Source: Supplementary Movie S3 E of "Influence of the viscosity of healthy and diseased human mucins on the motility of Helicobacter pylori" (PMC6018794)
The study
The authors place the stomach bacterium Helicobacter pylori in culture broth, pig gastric mucin, and mucins purified from human stomach surface, glands and one tumor. They track bacteria and micron-size particles to study motility and the mechanical properties of the solutions. Strain J99 wild type is compared with a mutant lacking two adhesins.

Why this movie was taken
It is one of eight sample movies, one per medium and strain. It shows J99 wild type in HM1NS, a mucin from the surface of a normal human stomach (15 mg/ml), with pH 4 buffer added. Single-panel, unlabelled phase contrast, 40x objective, focused mid-plane between slide and coverslip, room temperature, 33 frames per second; printed clock 0.03 to 9.00 s. Scale bar 15 µm. The incubation time before filming is not given for this clip. The paper does not identify the bright spots and rings.

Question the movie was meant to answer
Do the bacteria swim in this mucin under these conditions, and if so, how many, how fast and along what kind of paths?

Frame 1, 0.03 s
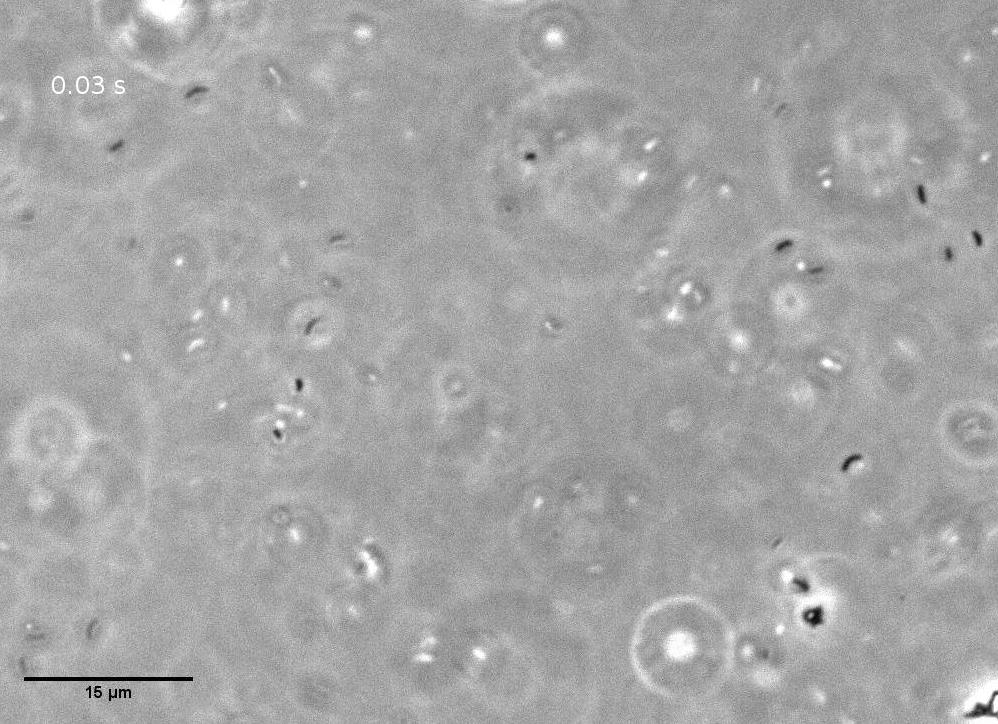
The system is Helicobacter pylori suspended in purified mucin from the surface of a normal human stomach. This species is a curved to helical rod that swims with a bundle of rotating flagella at one pole, too thin to resolve here. In other work, the cell's urease splits urea into ammonia, raising the pH and loosening mucin that gels in acid, and its adhesins BabA and SabA can tether it to mucin sugars. J99 wild type carries its adhesins, so at pH 4 three things could decide whether a cell travels: its motor's thrust, the resistance of the mucin, and binding to it. The movie tests that outcome but cannot by itself separate the causes.

At the start, the bacteria are dispersed, mostly singly, through the depth of the medium. Dark rods about 2 µm long, some visibly bent, lie near focus and point in many directions, with no shared alignment; shorter dark bodies are probably cells tilted toward the viewer. Bright spots and rings may be defocused bacteria, mucin aggregates or debris, so total cell number is uncertain. Intact rod shape is compatible with live cells but does not prove it, and one frame cannot tell swimming cells from trapped ones.

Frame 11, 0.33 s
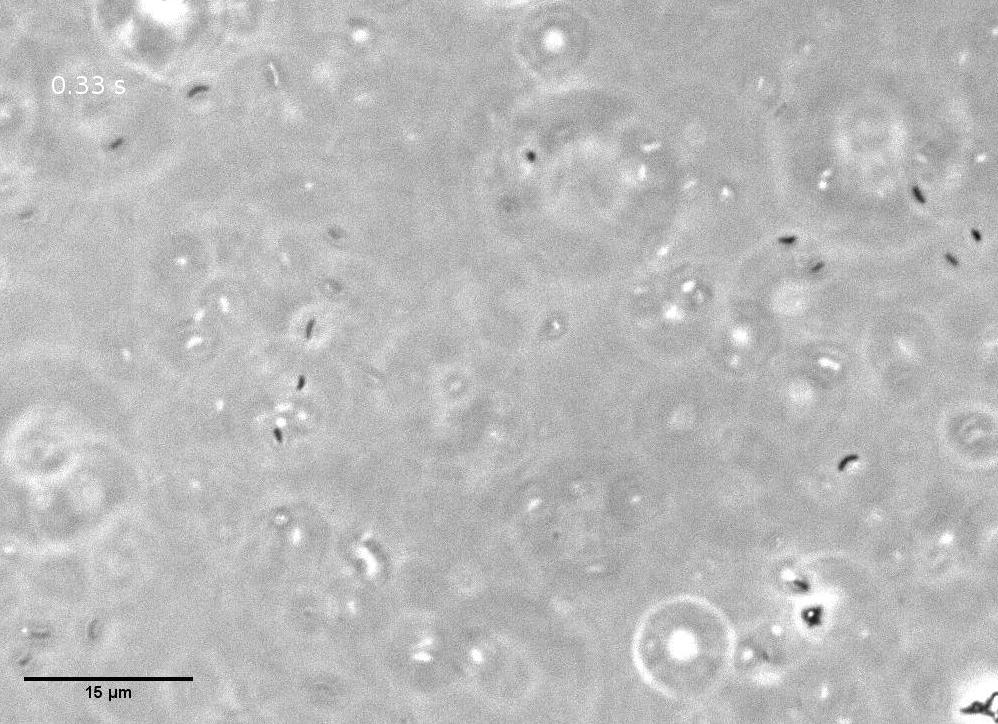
Most bacteria near focus jostle and turn over these 0.3 s, but at least one faint cell is probably swimming. Near the upper left of the scene, below the nearest dark rod, a small dark body travels about 2 µm in nearly one direction, roughly 7 to 8 µm/s, and blurs as it goes, so it is probably swimming obliquely out of focus. Rods nearby stay in place, which argues against flow. The sharp rods elsewhere shift by only about half a micron or less, as thermal agitation would allow.

Several rods pivot nearly in place, including one of the close pair and the slender cell beside it, so the mucin is not locking those cells rigidly. Weak flagellar wobble or a loose adhesin tether could look similar. Some other changes in rings and faint rods are probably shifts in depth, so motion along that axis may be missed. The interval is too short to expose slow swimmers among the jittering cells.

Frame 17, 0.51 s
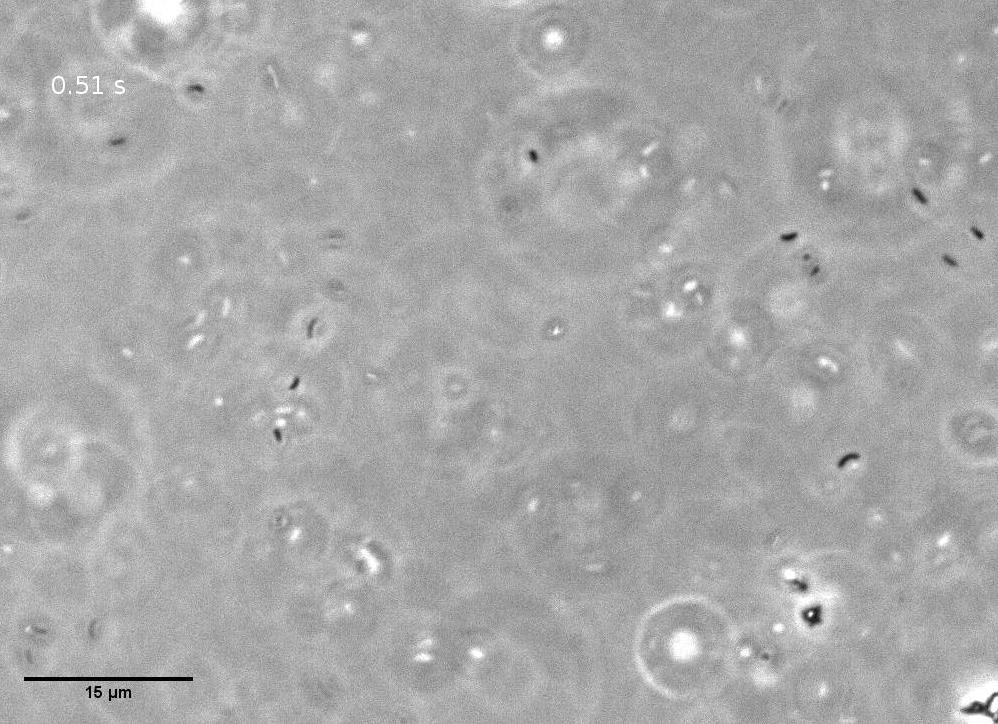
The sharp bacteria near focus keep jittering and turning about their own centres. Over these 0.18 s they shift by about half a micron at most; this still fits thermal motion, although a loose tether, weak flagellar wobble or slow swimming is not excluded. The faint swimmer near the upper left has blurred too much to follow reliably, as expected if it is leaving the focal plane.

The clearest change is in depth. Beside the slender cell near the close pair, a compact bright spot fades and gives way to a small dark body a few tenths of a micron further on, just over 1 µm from the slender cell. The slender cell itself stays put, so this is probably a separate bacterium, seen nearly end-on, entering the focal plane. The switch from bright to dark within a fraction of a second shows that a bright spot can be a cell at another depth. It is not division, which is far too slow for this interval.

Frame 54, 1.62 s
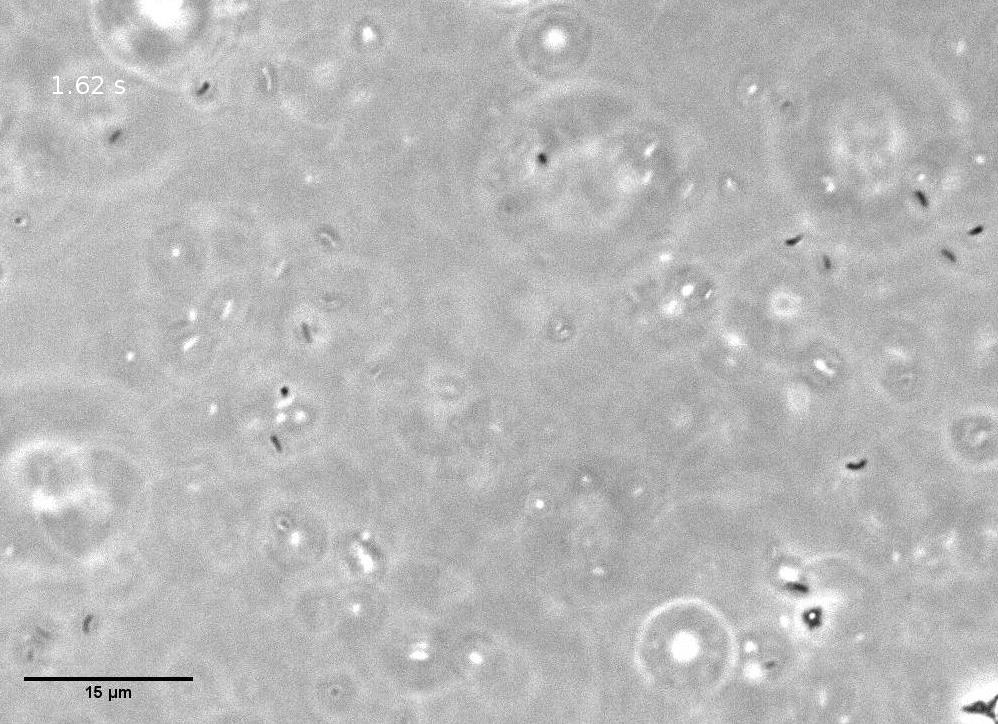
Two bacteria travel in this 1.1 s while most rods near focus still only wander. The faint cell near the upper left is probably the same one seen earlier; it reappears as a small bright spot and covers about 5.6 µm in 0.7 s along a nearly straight path, close to 8 µm/s. Its neighbours barely shift, so active propulsion is the likely cause.

The small body beside the slender cell separates from it, turns from dark to bright, and follows a curved path about 4 µm long, roughly 3 to 4 µm/s, before blurring away. Its passage through focus suggests a bacterium swimming obliquely across the focal plane. The slender cell stays behind as one short rod, which shows these were two bodies.

Most other rods shift by about half a micron, in differing directions, but reorient freely. One of the close pair swings through a large angle, a rod by the central-left bright cluster tips nearly end-on, and the isolated bent cell gradually reverses its apparent curvature, probably by rolling. This fits thermal agitation in a fluid rather than confinement in a stiff gel; flexible tethers or weak motors remain possible.

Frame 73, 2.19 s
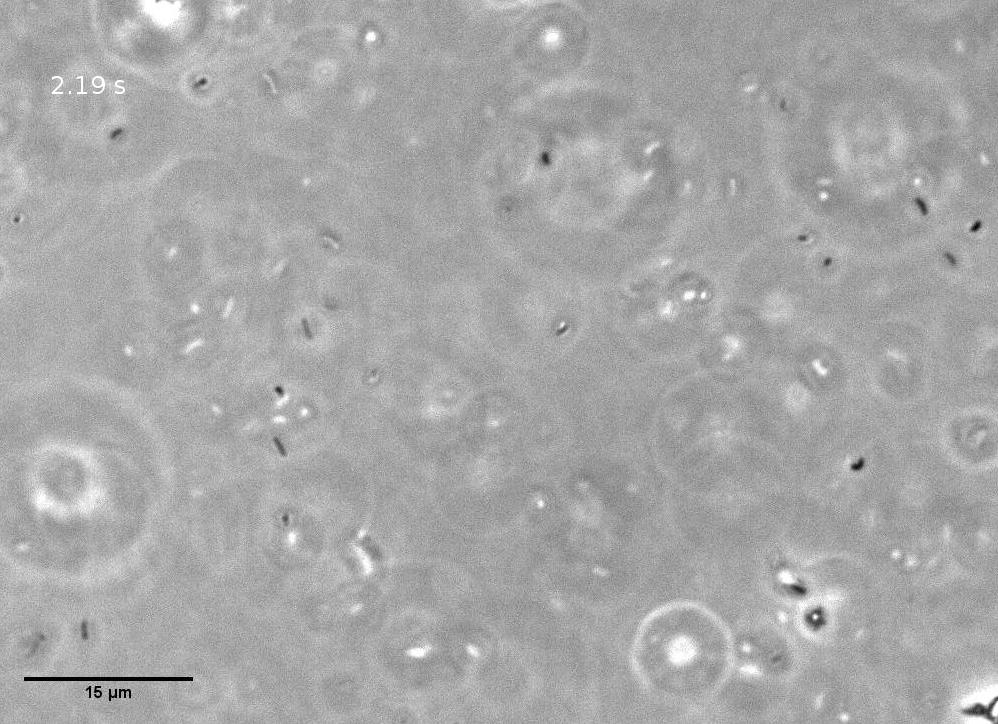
The bacteria near focus still wander and tumble without swimming. Over 0.57 s, a 10 µm/s swimmer would have covered nearly 6 µm, but the rods I can follow shift by less than about 1 µm in mixed directions, as expected of thermal motion.

Much of their motion is now out of the plane. The isolated bent cell progressively foreshortens with its centre almost fixed, so it is probably tipping as well as rolling, and two rods on the right of the field shorten to dark spots. A flexible tether could allow this pivoting too, but tight, side-on attachment would not.

Near mid-field, a faint bright pair within a ring gradually becomes a small dark body with little lateral shift. This is probably a cell drifting or tilting into focus, which supports the idea that at least some rings are defocused bacteria. The large defocused object at the left also becomes more ring-like, probably by shifting in depth or turning; its identity remains unknown.

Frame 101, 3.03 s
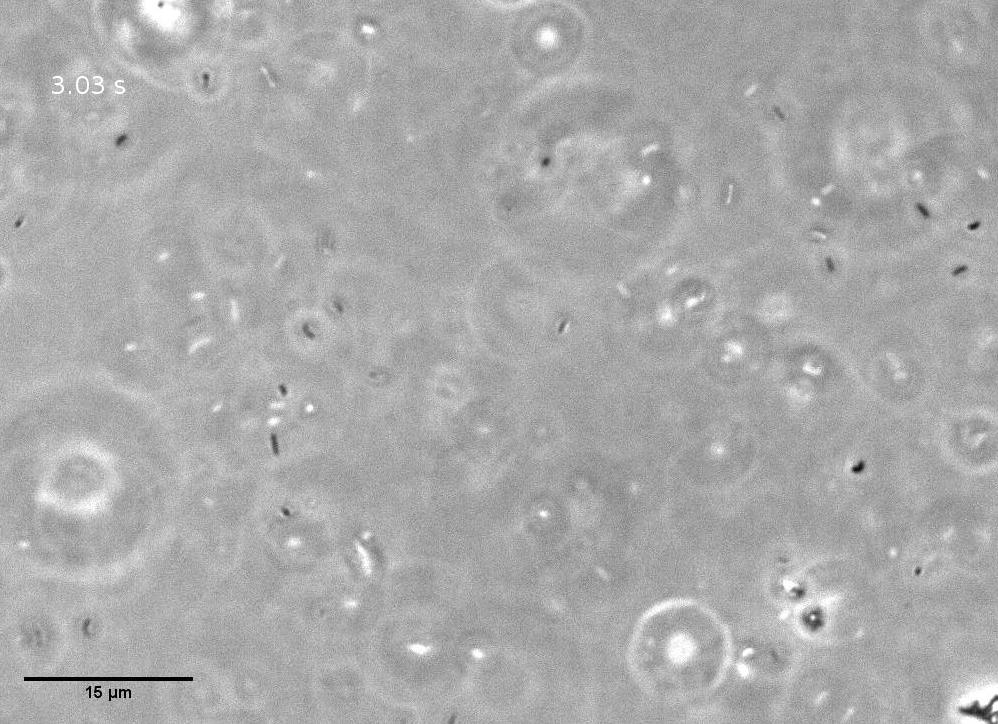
The bacteria still diffuse and turn without swimming. Over 0.84 s a 10 µm/s swimmer would have covered about 8 µm, but most of the rods I can follow end within 1 µm of their start, in mixed directions. The largest clear shift near focus, about 1.3 µm by the lowest of the dark rods on the right, accompanies a large in-plane turn and builds up gradually, with no run. That fits thermal motion, and shows this cell is not held tightly.

Tipping is reversible: one rod that had shortened to a spot lengthens again. A straight rod near the scale bar gradually shows a curved profile with little displacement, probably a curved or helical cell rolling about its long axis.

Near the lower right, a bright spot seems to give way to a dark body about 1 µm away, probably one cell changing depth. This further suggests that some bright spots are defocused bacteria. The lack of runs could reflect stalled or inactive motors or a loose tether; these frames cannot say which.

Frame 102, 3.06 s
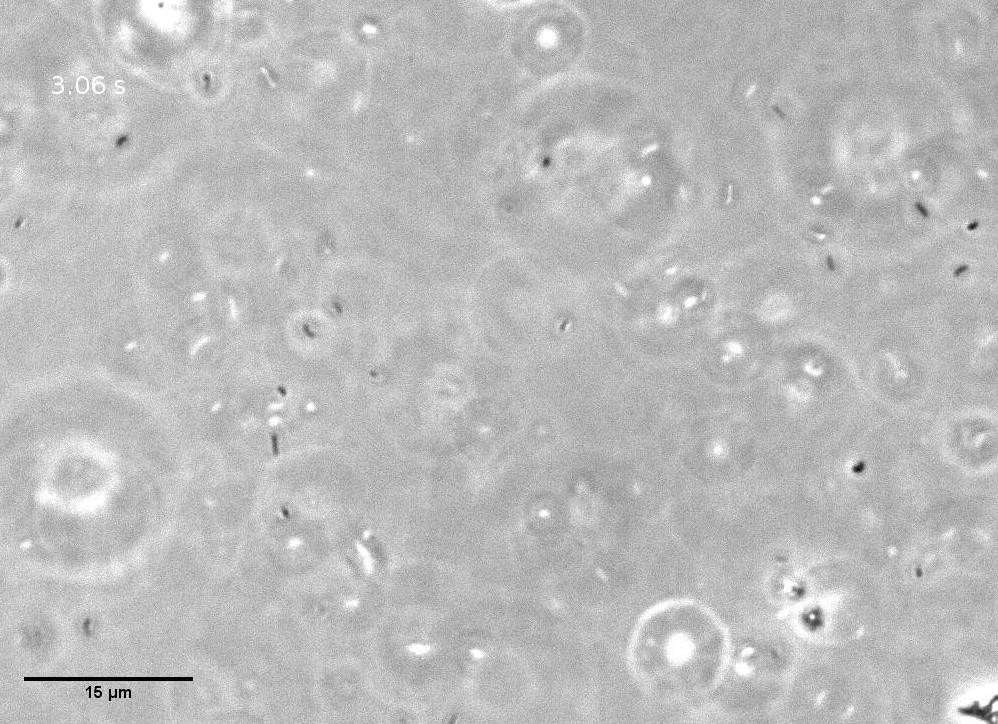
The bacteria show no new behaviour over this single frame step of 0.03 s. The dark rods near focus keep their positions to within a few tenths of a micron and nearly the same orientations, and the small differences vary from cell to cell, so nothing suggests a shared drift.

This step is too short to test for swimming. Most bodies appear to shift by about 0.1 µm, partly because their positions cannot be fixed more finely, and a cell swimming at 3 µm/s would advance by about the same amount. The evidence for or against runs therefore still rests on the longer intervals.

Slight changes in the contrast of a few rods, including a faint one left of mid-field that looks darker, could be small tilts or depth shifts. However, the whole field also brightens slightly, so I would not read these changes as cell behaviour from one frame. The rods near focus can move and turn locally; this step adds nothing on propulsion.

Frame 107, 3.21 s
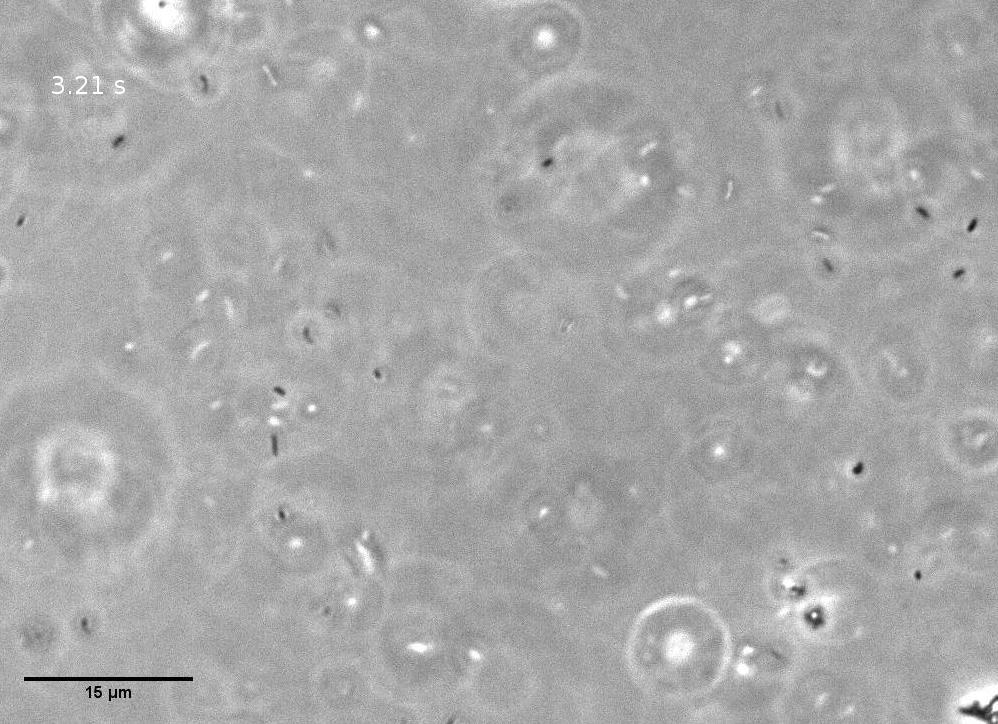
The bacteria near focus keep diffusing and tipping, with no sign of propulsion. Over 0.15 s a 10 µm/s swimmer would have gone about 1.5 µm, but the rods I can follow shift by roughly 0.4 µm or less in differing directions, about what thermal motion should give a 2 µm rod in a fluid not much thicker than water. A very slow swimmer could still hide in steps this small.

Turning is again the clearer motion. The upper dark cell of the small column left of mid-field lengthens from a spot to a short oblique rod, so it is probably tipping into the focal plane. Two rods at the upper right swing steeper without travelling. Near mid-field, a small cell loses its dark core and becomes a faint bright pair, probably by leaving focus. Bright-looking bodies can therefore be cells at another depth.

The large defocused object at the left gradually changes outline while staying put, probably by turning or shifting in depth; its identity remains unknown.

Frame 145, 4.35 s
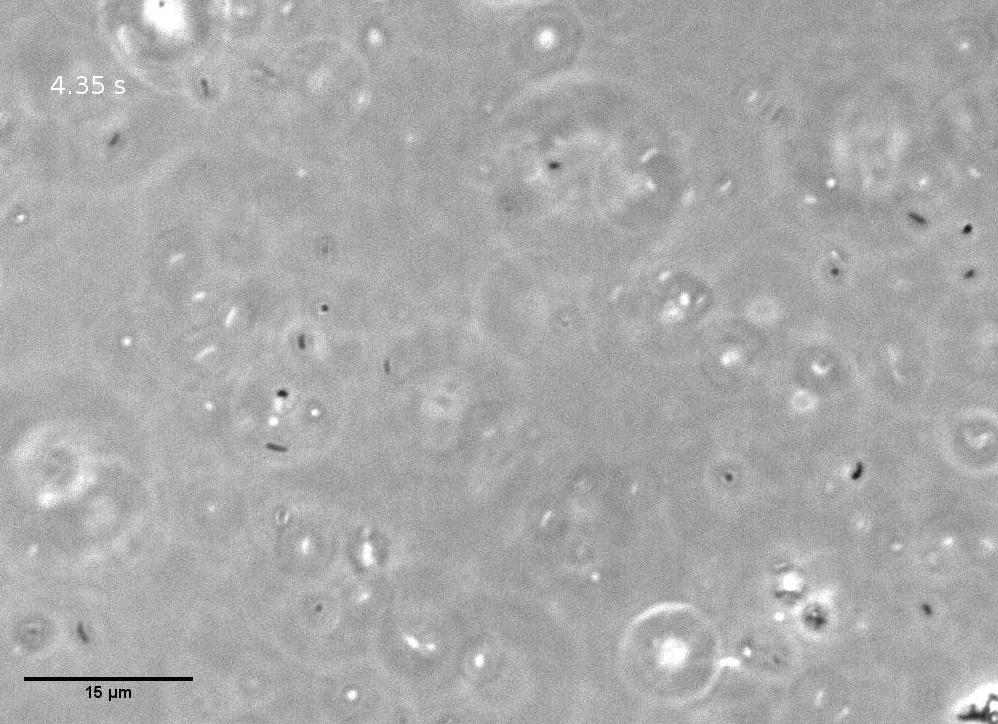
Most bacteria still diffuse and turn in place, typically ending within about half a micron, but several cells now travel. A dark cell at the lower right, above the scene's dark clump, moves about 3 µm in one direction over 1.14 s, steadily at roughly 2.7 µm/s. Its path is several times longer than the typical shift and the bent rod above barely moves, so weak swimming is more likely than chance or flow.

Between these two and mid-field, a bright spot shifts about 2.4 µm and turns into a dark body partway, probably a cell swimming obliquely into focus. Upper left of the column, a bright rod-like body that had kept its place sets off near the end, moves toward the column and fades to a dark smudge. It covers roughly 3.6 µm in 0.42 s, probably a faster swimmer changing depth, though the smudge is hard to locate. One rod of the close pair also slides about 2 µm while out of focus, possibly another slow swimmer.

The lower rod of the column swings nearly a quarter turn, mostly in the second half, with its centre almost fixed. A large thermal turn, a flexible tether or a weak motor could all do this.

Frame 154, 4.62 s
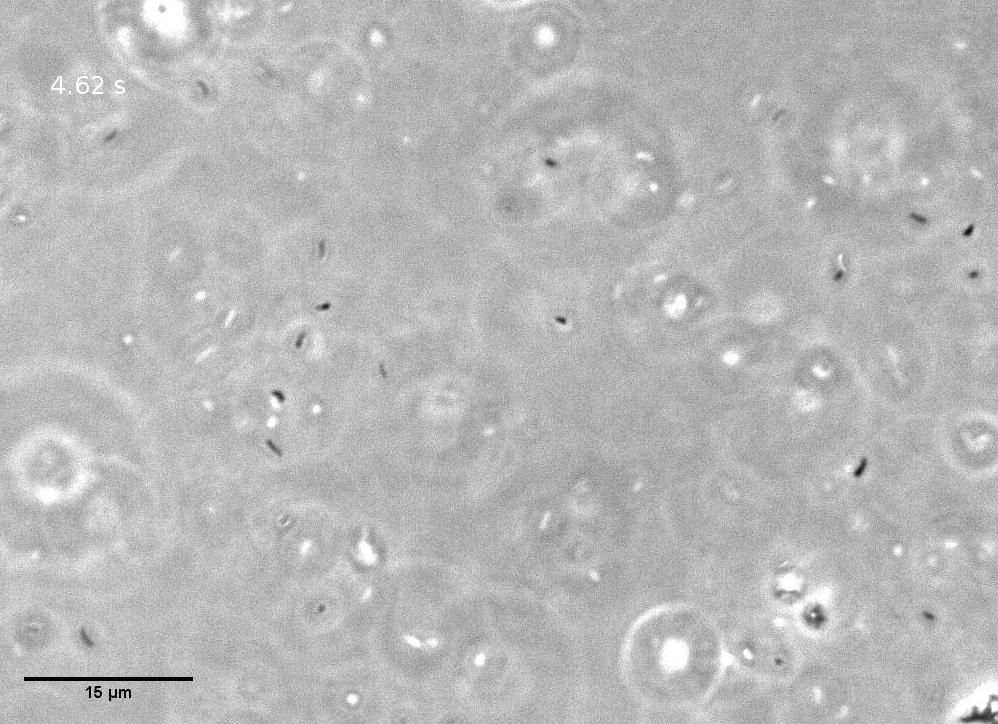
One bacterium clearly runs in these 0.27 s, while most only turn and shift in depth. The dark body left of the bent rod fades to a faint ring and re-emerges as a pale spot about 1.7 µm further along its earlier heading, roughly 6 µm/s. Typical bodies shift about 0.3 µm in this time. Its continuing travel through these contrast changes suggests a cell swimming obliquely through the focal plane, now faster than before.

Upper left of the column, the dark smudge slides along a bright rod-like body by roughly 2 µm, probably the swimmer that set off earlier, though overlap makes this uncertain. The lower-right cell moves about 0.6 µm while swinging toward a flatter angle, close to its previous pace and compatible with continued weak swimming.

Other cells behave differently: a faint ring near mid-field condenses into a sharp dark body almost in place, which argues against a stage or focus shift. The small column's upper spot tips into a short rod, and its lowest rod turns further, so local rotation stays fairly free.

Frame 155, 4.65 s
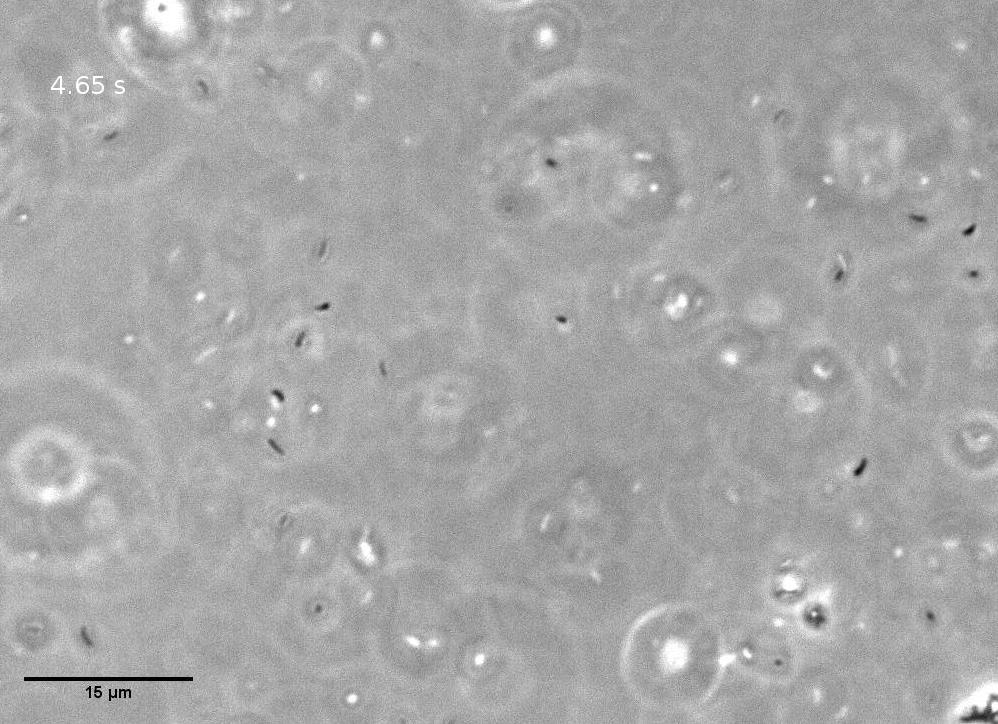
The bacteria do nothing new in this single frame step of 0.03 s. The rods near focus shift by about 0.2 to 0.3 µm at most and keep nearly the same headings. A 10 µm/s swimmer would advance only about 0.3 µm, so this step cannot test for swimming.

The probable weak swimmer at the lower right moves only about 0.2 µm and looks shorter and rounder, probably from a slight tilt. That neither supports nor weakens propulsion. The bent rod above it stays essentially in place.

Several bright spots across the field soften together, which points to a small focus or image-quality change rather than many cells moving in depth at once. The earlier reading stands: most cells wander and turn locally, and a few travel.

